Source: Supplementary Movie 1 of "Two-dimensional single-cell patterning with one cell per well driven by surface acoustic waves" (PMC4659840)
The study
The authors build a microfluidic chamber on a lithium niobate chip with four sets of transducers, which send intersecting sound waves into the liquid and create a two-dimensional acoustic force field. They test how particles and cells behave when the acoustic wavelength (λ) is close to the cell diameter (D).

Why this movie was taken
It examines the effect of changing the frequency while cells are in the field. Human lymphocytes from peripheral blood are suspended in the chamber, and the frequency is raised continuously from 110 MHz (λ/D about 4) to 126 MHz (λ/D about 3.5); the wavelength shortens as the frequency rises. It is a single view that looks like transmitted light. The paper's lymphocytes were labelled with CFSE and anti-CD4 and sorted, but no fluorescence is evident in the supplied frames. No clock, frequency readout or scale bar is visible in these frames; frame interval, power and flow are not stated for this movie.

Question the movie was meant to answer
Does the arrangement of the cells, relative to one another and across the field, change as the frequency is raised, and if so how?

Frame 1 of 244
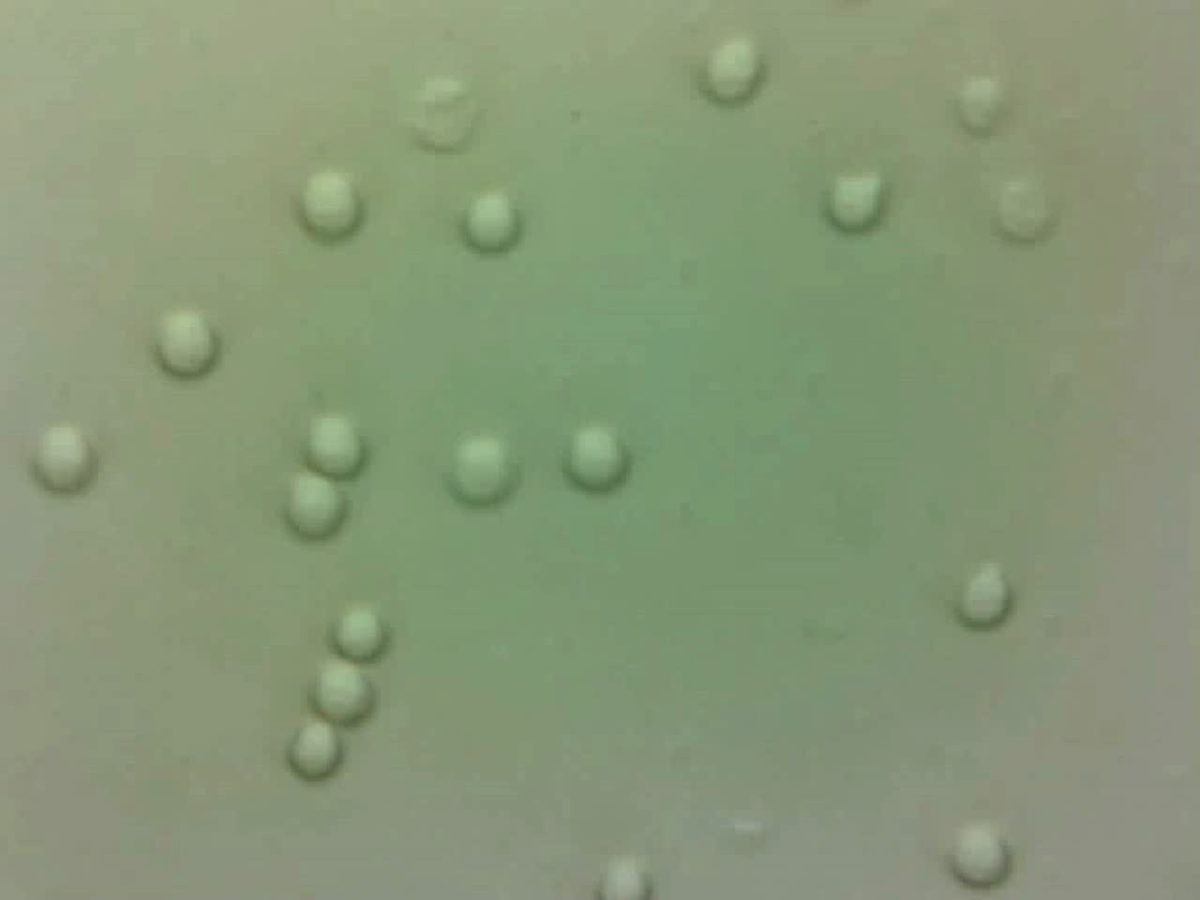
These are human blood lymphocytes in suspension: round, resting cells with a large nucleus and thin rim of cytoplasm, which are not crawling on a substrate and have no obvious means of swimming. Their position should therefore be set by outside forces. Because cells are generally slightly denser and stiffer than the medium, a standing sound field usually pushes them toward pressure minima, while sound scattered between neighbours and streaming of the liquid can add attraction, repulsion or drift. At λ/D near 4, half a wavelength spans only about two cell diameters, so each trap is barely larger than its occupant. Raising the frequency shrinks the traps further, testing whether single cells still hold their own sites.

At the start, most cells stand alone, and the well-separated ones already fall within about 0.2 diameter of one square grid with sites roughly two diameters apart, so the field is probably already trapping them; most sites are empty. A touching pair and a chain of three break the pattern; these cells may share a trap, attract acoustically or adhere, and one frame cannot say which. The side-by-side pair at mid-field has centres just under two diameters apart, slightly closer than the grid. Most cells are smooth and refractile, consistent with intact membranes. Two are pale and grainy, probably damaged or dying, although a different focal height could contribute.

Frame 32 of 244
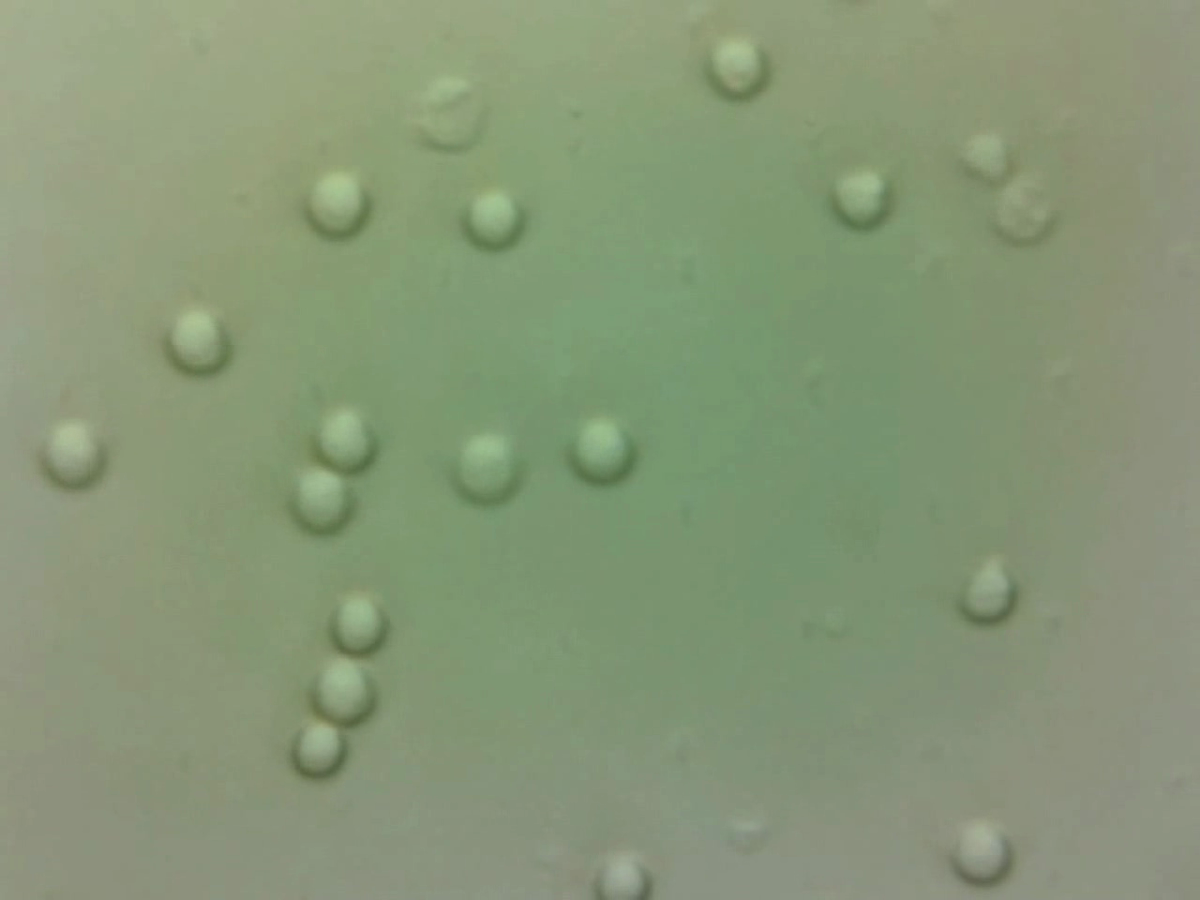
The cells mostly keep their places early in the sweep, but one small lymphocyte gives up its site and joins a neighbour. It travels about one cell diameter toward the pale, grainy cell near the edge of the group, arriving in a brief early move and then staying beside it. Because a passive cell in liquid stops almost as soon as the force balances, this start and stop suggests capture at a new stable position, not steady drift. The grainy cell barely moves, so it is probably held more firmly, perhaps even touching the floor. A shifted trap, acoustic attraction or both could explain the approach; adhesion might hold the cells afterward but could not act across the initial gap.

Elsewhere, the touching pair persists and the trio loosens only slightly at one end. Many cells creep a fraction of a diameter, generally more at the side of the group farthest from the hop. That gradient would fit a slightly contracting acoustic pattern, but uneven streaming remains possible.

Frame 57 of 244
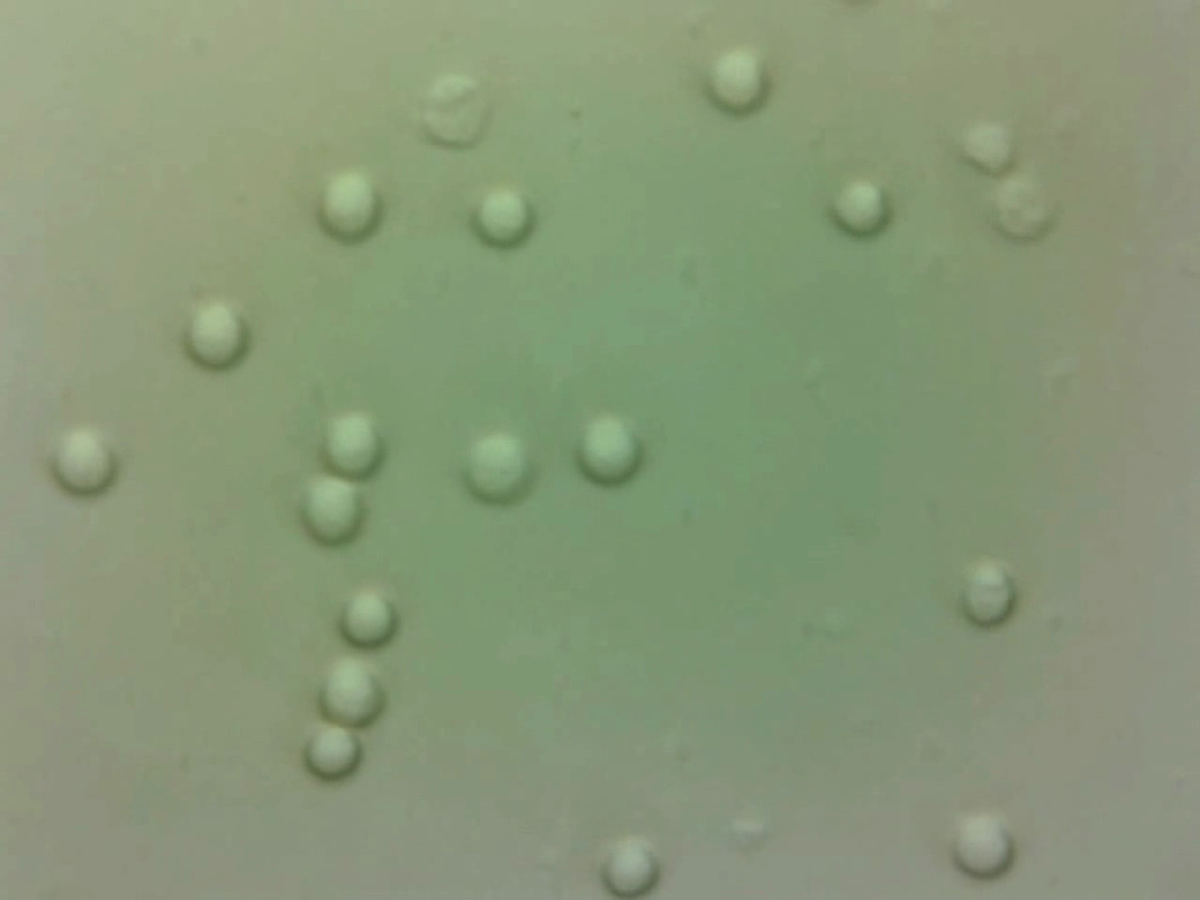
The suspended lymphocytes are being drawn gradually inward along both axes, as expected if the acoustic traps are closing up around a fixed region as the wavelength shortens. Cells on the side farthest from the earlier hop shift toward it by roughly 0.1 to 0.3 diameter while those opposite barely move that way; the top free cell descends and those at the bottom rise. This strengthens the contracting-pattern reading, although convergent streaming could contribute. The pale cell at the top hardly moves while its neighbours do, so it is probably stuck to the floor or weakly driven.

Local forces add to this trend. The pair and trio survive but loosen slightly, and the trio straightens as the gap between the two groups narrows. The cell that hopped edges back from its grainy partner, arguing against firm adhesion there. A lone teardrop-shaped lymphocyte becomes round in outline, probably by turning, though rounding up is possible.

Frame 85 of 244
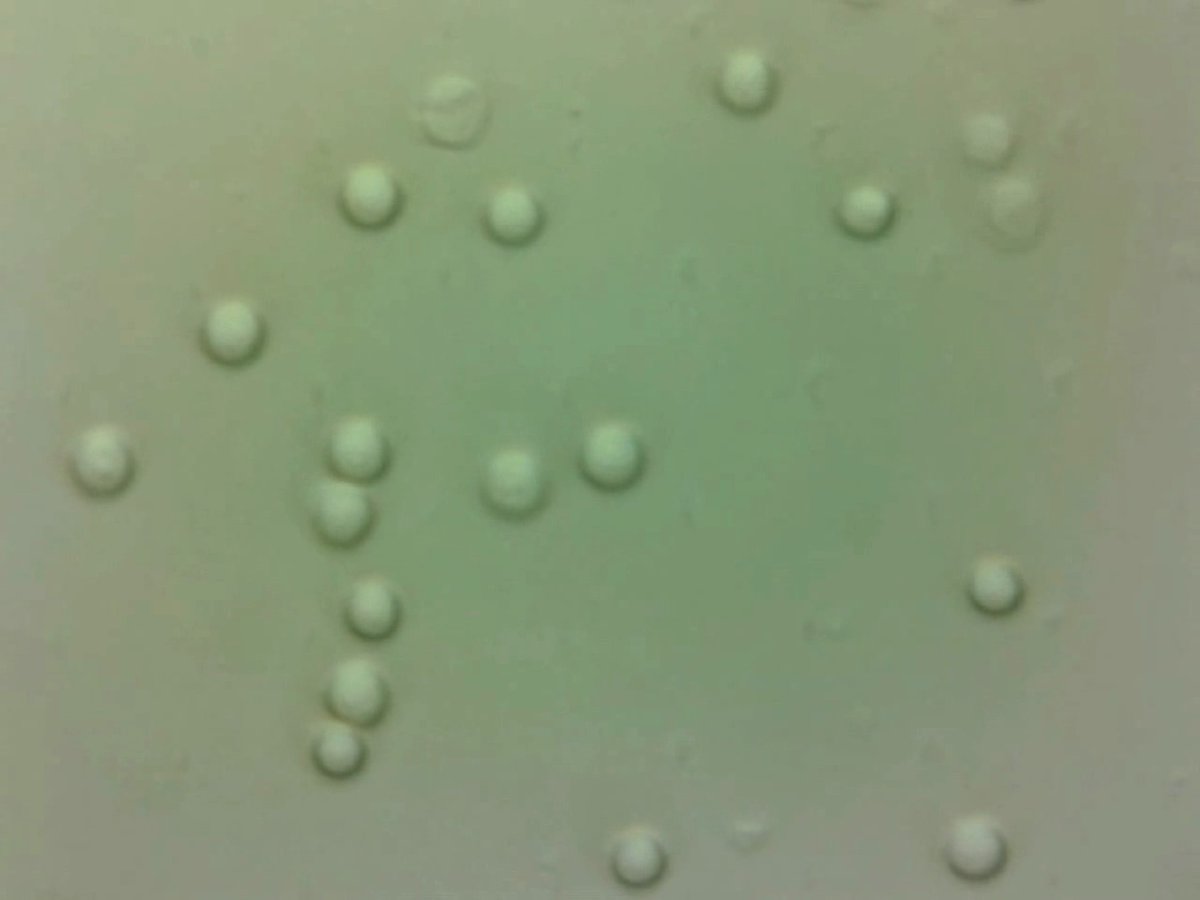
The suspended lymphocytes keep gathering inward, but local forces now bend individual paths. Cells at the side opposite the earlier hop again move far, by 0.3 to nearly 0.4 diameter. On the hop's side, the low corner cell comes inward slightly while the cell above it edges outward, so a contracting trap pattern explains the trend but not every path.

The trio is dividing: its top cell moves away toward the pair above while the lower two stay in contact, so their holding force outlasts the shift. It was probably held in a separate trap, or is being drawn by the pair. At mid-field, the larger cell slides diagonally by 0.4 diameter, as far as any cell at the edge, and narrows its gap to its partner, which barely moves. Neighbour attraction or a local irregularity in the field could do this; uniform contraction alone could not.

The hopped cell and its grainy neighbour blur together while others stay sharp, suggesting vertical movement and weakening my idea that the grainy cell was on the floor. Further damage could add to its fading. The pale top cell stays fixed and equally clear, consistent with attachment.

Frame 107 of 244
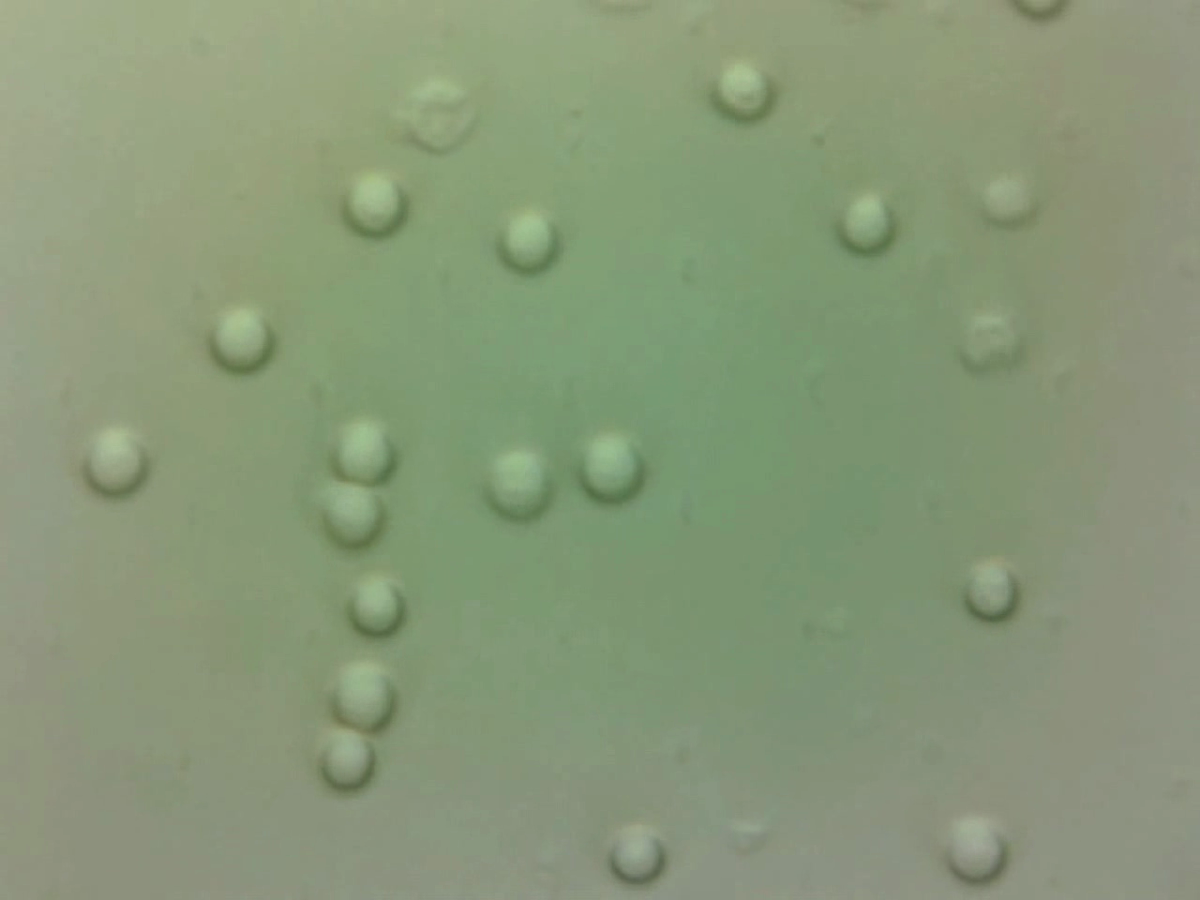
The grainy lymphocyte abruptly gives up its site, as if its trap became too weak to hold it. After lingering almost in place, it jumps about two cell diameters toward mid-height of the field near the end of the interval. Half a wavelength is about two diameters here, so this looks like a hop to a neighbouring trap. Its small companion moves about one diameter in the same direction over the interval, mostly at the moment of the jump, ending near the vacated site. Their easy separation rules out firm adhesion, and the grainy cell was clearly not anchored.

The upper cells all shift inward, one with a late step of nearly half a diameter, and another enters from the top edge, extending the contraction. The pair persists, while the former trio divides further, with its lower doublet moving slightly outward.

I had read the pale top cell as attached, but it slides about 0.2 diameter away from its neighbours; damage probably weakens its acoustic response, leaving streaming more influence.

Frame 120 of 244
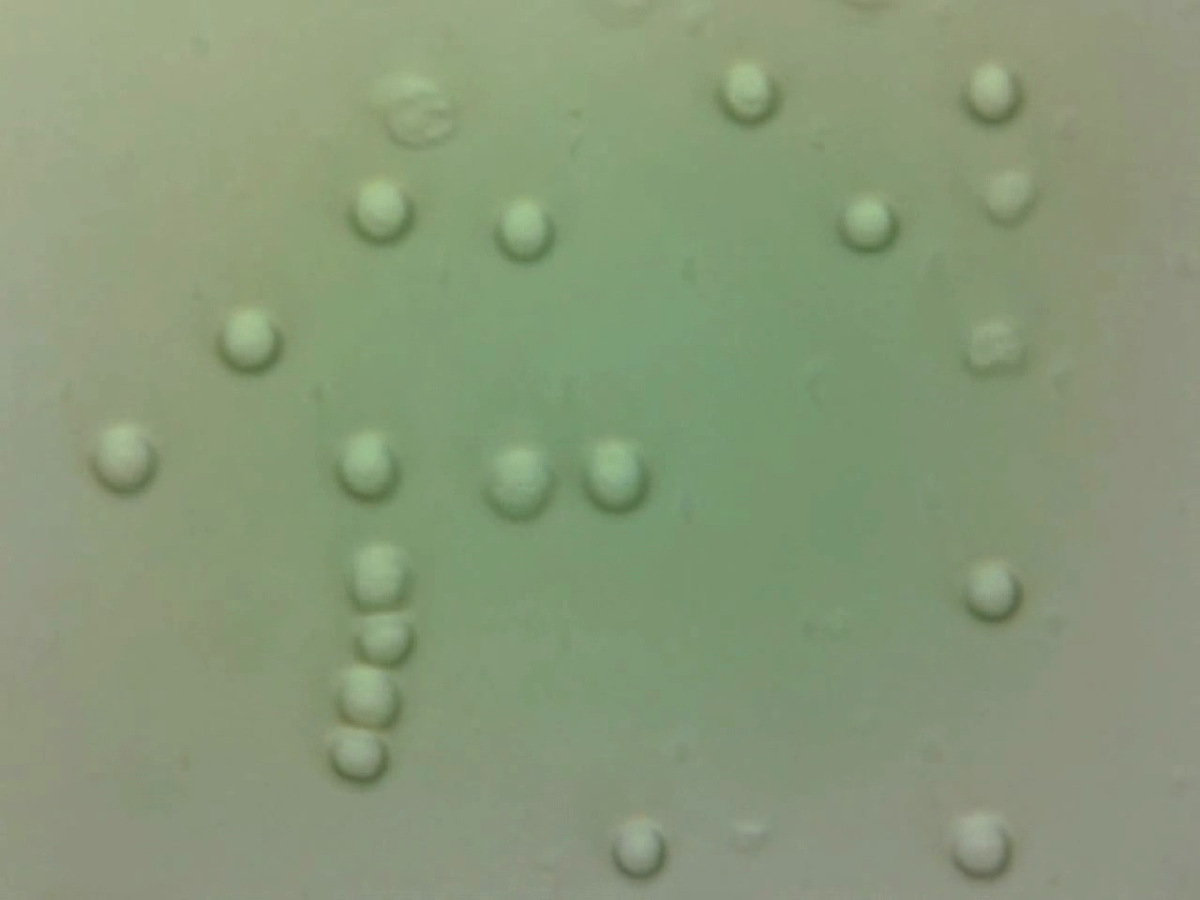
One lymphocyte leaves the touching pair and squeezes in beside the lone cell below, as if the narrowing upper trap can no longer hold two. The pair first settles downward and opens slightly; then, late in the interval, its lower cell jumps about one diameter. The remaining cell moves a fifth of a diameter toward the site's centre, while the receiving cell is displaced about 0.6 diameter until it touches the lower doublet. The chain of four is therefore probably two neighbouring doubly occupied traps, not one cluster: occupancy changes from two-one-two to one-two-two. This supports the earlier idea that the trio's top cell had its own trap.

The cell entering at the top edge also hops, early and diagonally by nearly two diameters, then stays put on a free site. Most single cells still fit rows and columns roughly two diameters apart, close to half a wavelength, as the well-separated ones did from the start, so cells are being sorted among existing sites.

The pale cell keeps drifting outward against the others, consistent with weak trapping.

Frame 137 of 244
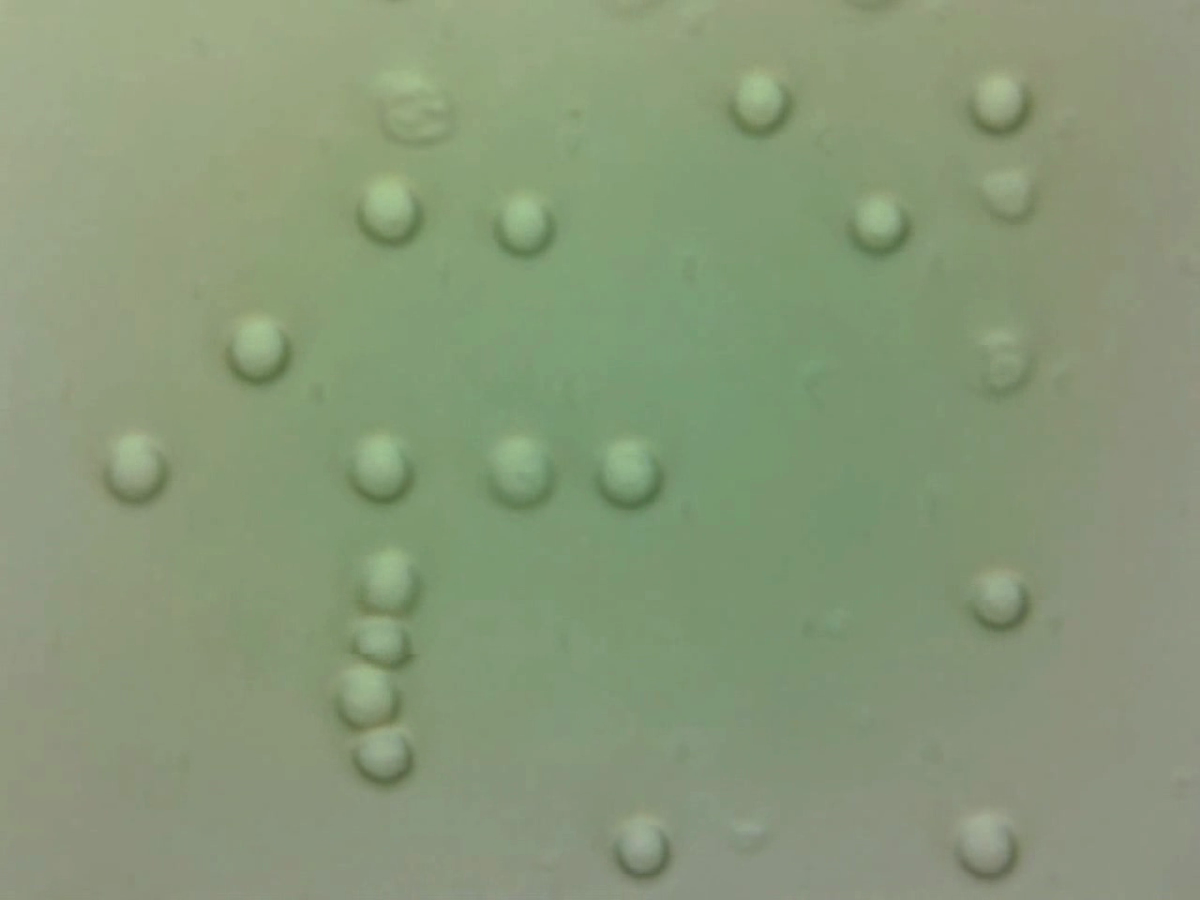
The lymphocytes keep their two-two grouping while the shrinking traps rearrange the cells within each site. Each doublet turns: the lowest cell swings steadily by about 0.4 diameter around its partner, which stays put and in contact, and the upper doublet tilts the opposite way. Late in the interval the upper two cells briefly rise together by almost half a diameter, open a gap above the lower doublet, then return. That supports my reading of two doubly occupied traps, with each pair held by acoustic attraction, adhesion or both, and little binding between pairs.

At mid-field, the two closely spaced neighbours, whose centres were about 1.6 diameters apart and never touched, space out by about 0.2 diameter, making columns there more even, probably as each settles toward its own trap.

Most free cells shift the same way by 0.1 to 0.2 diameter, including those on the hop's side, which move outward while floor debris stays still. My picture of contraction around the middle of this view was too simple: the pattern's fixed point may lie farther that way, or streaming adds drift. The pale top cell does not follow.

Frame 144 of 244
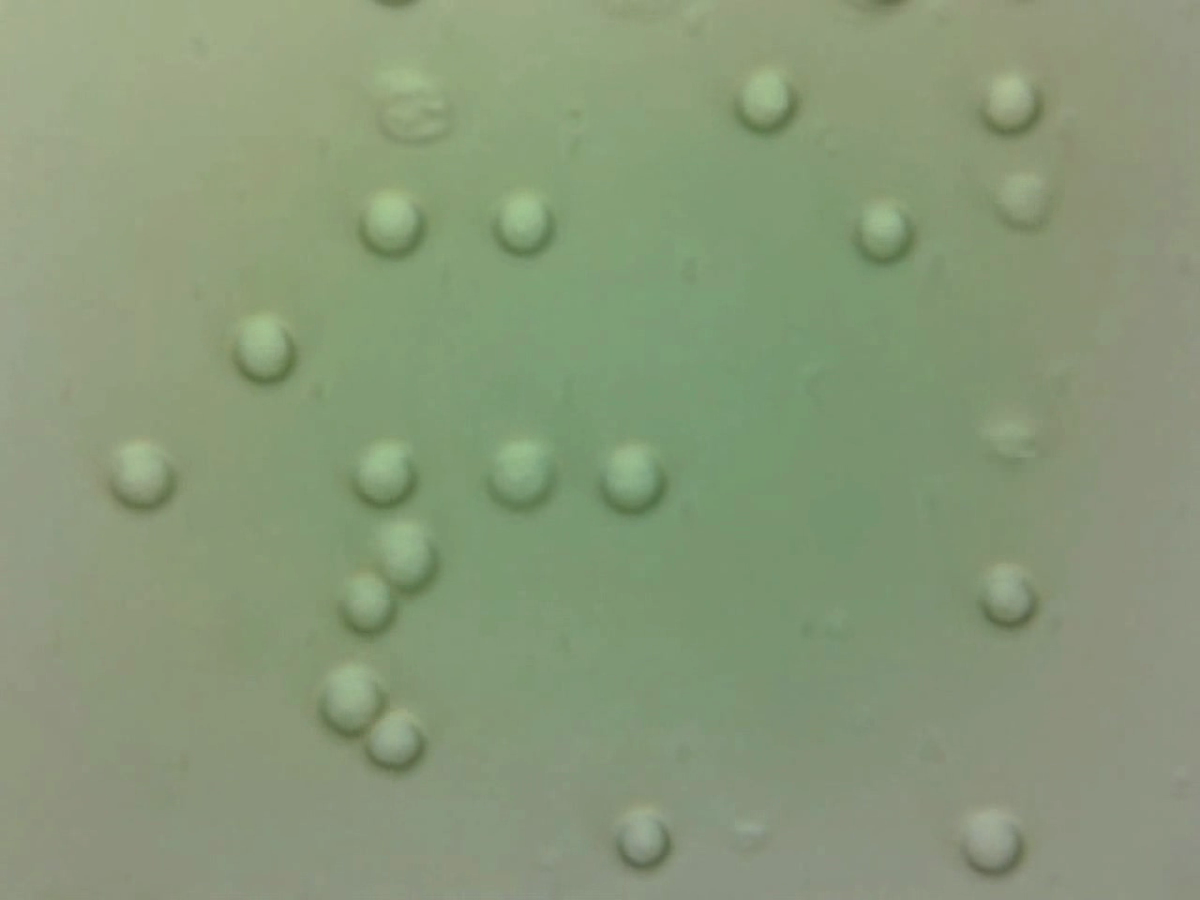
The four-cell chain opens into two doublets, probably because each pair now fits better in its own shrinking trap. The lower pair tilts gradually at first; then, late in the interval, the upper pair abruptly rises by about 0.6 diameter and swings the opposite way, opening a gap of roughly half a diameter. Partners stay touching while the pairs part, supporting the two-trap reading and arguing against strong adhesion between them. This resembles the brief opening seen earlier and has so far lasted no longer, so persistence alone cannot show a new stable state; the stronger tilt of both pairs is what is new. Tilting also shortens each pair along the column, centring both near lattice sites.

At about the same time, the grainy lymphocyte slips about 1.4 diameters further along its column, most of the way to the next site, and fades, suggesting a weakly held cell leaving its site and changing height. It has not clearly settled. The single cells keep their sites, with a small shared drift and slightly straighter rows.

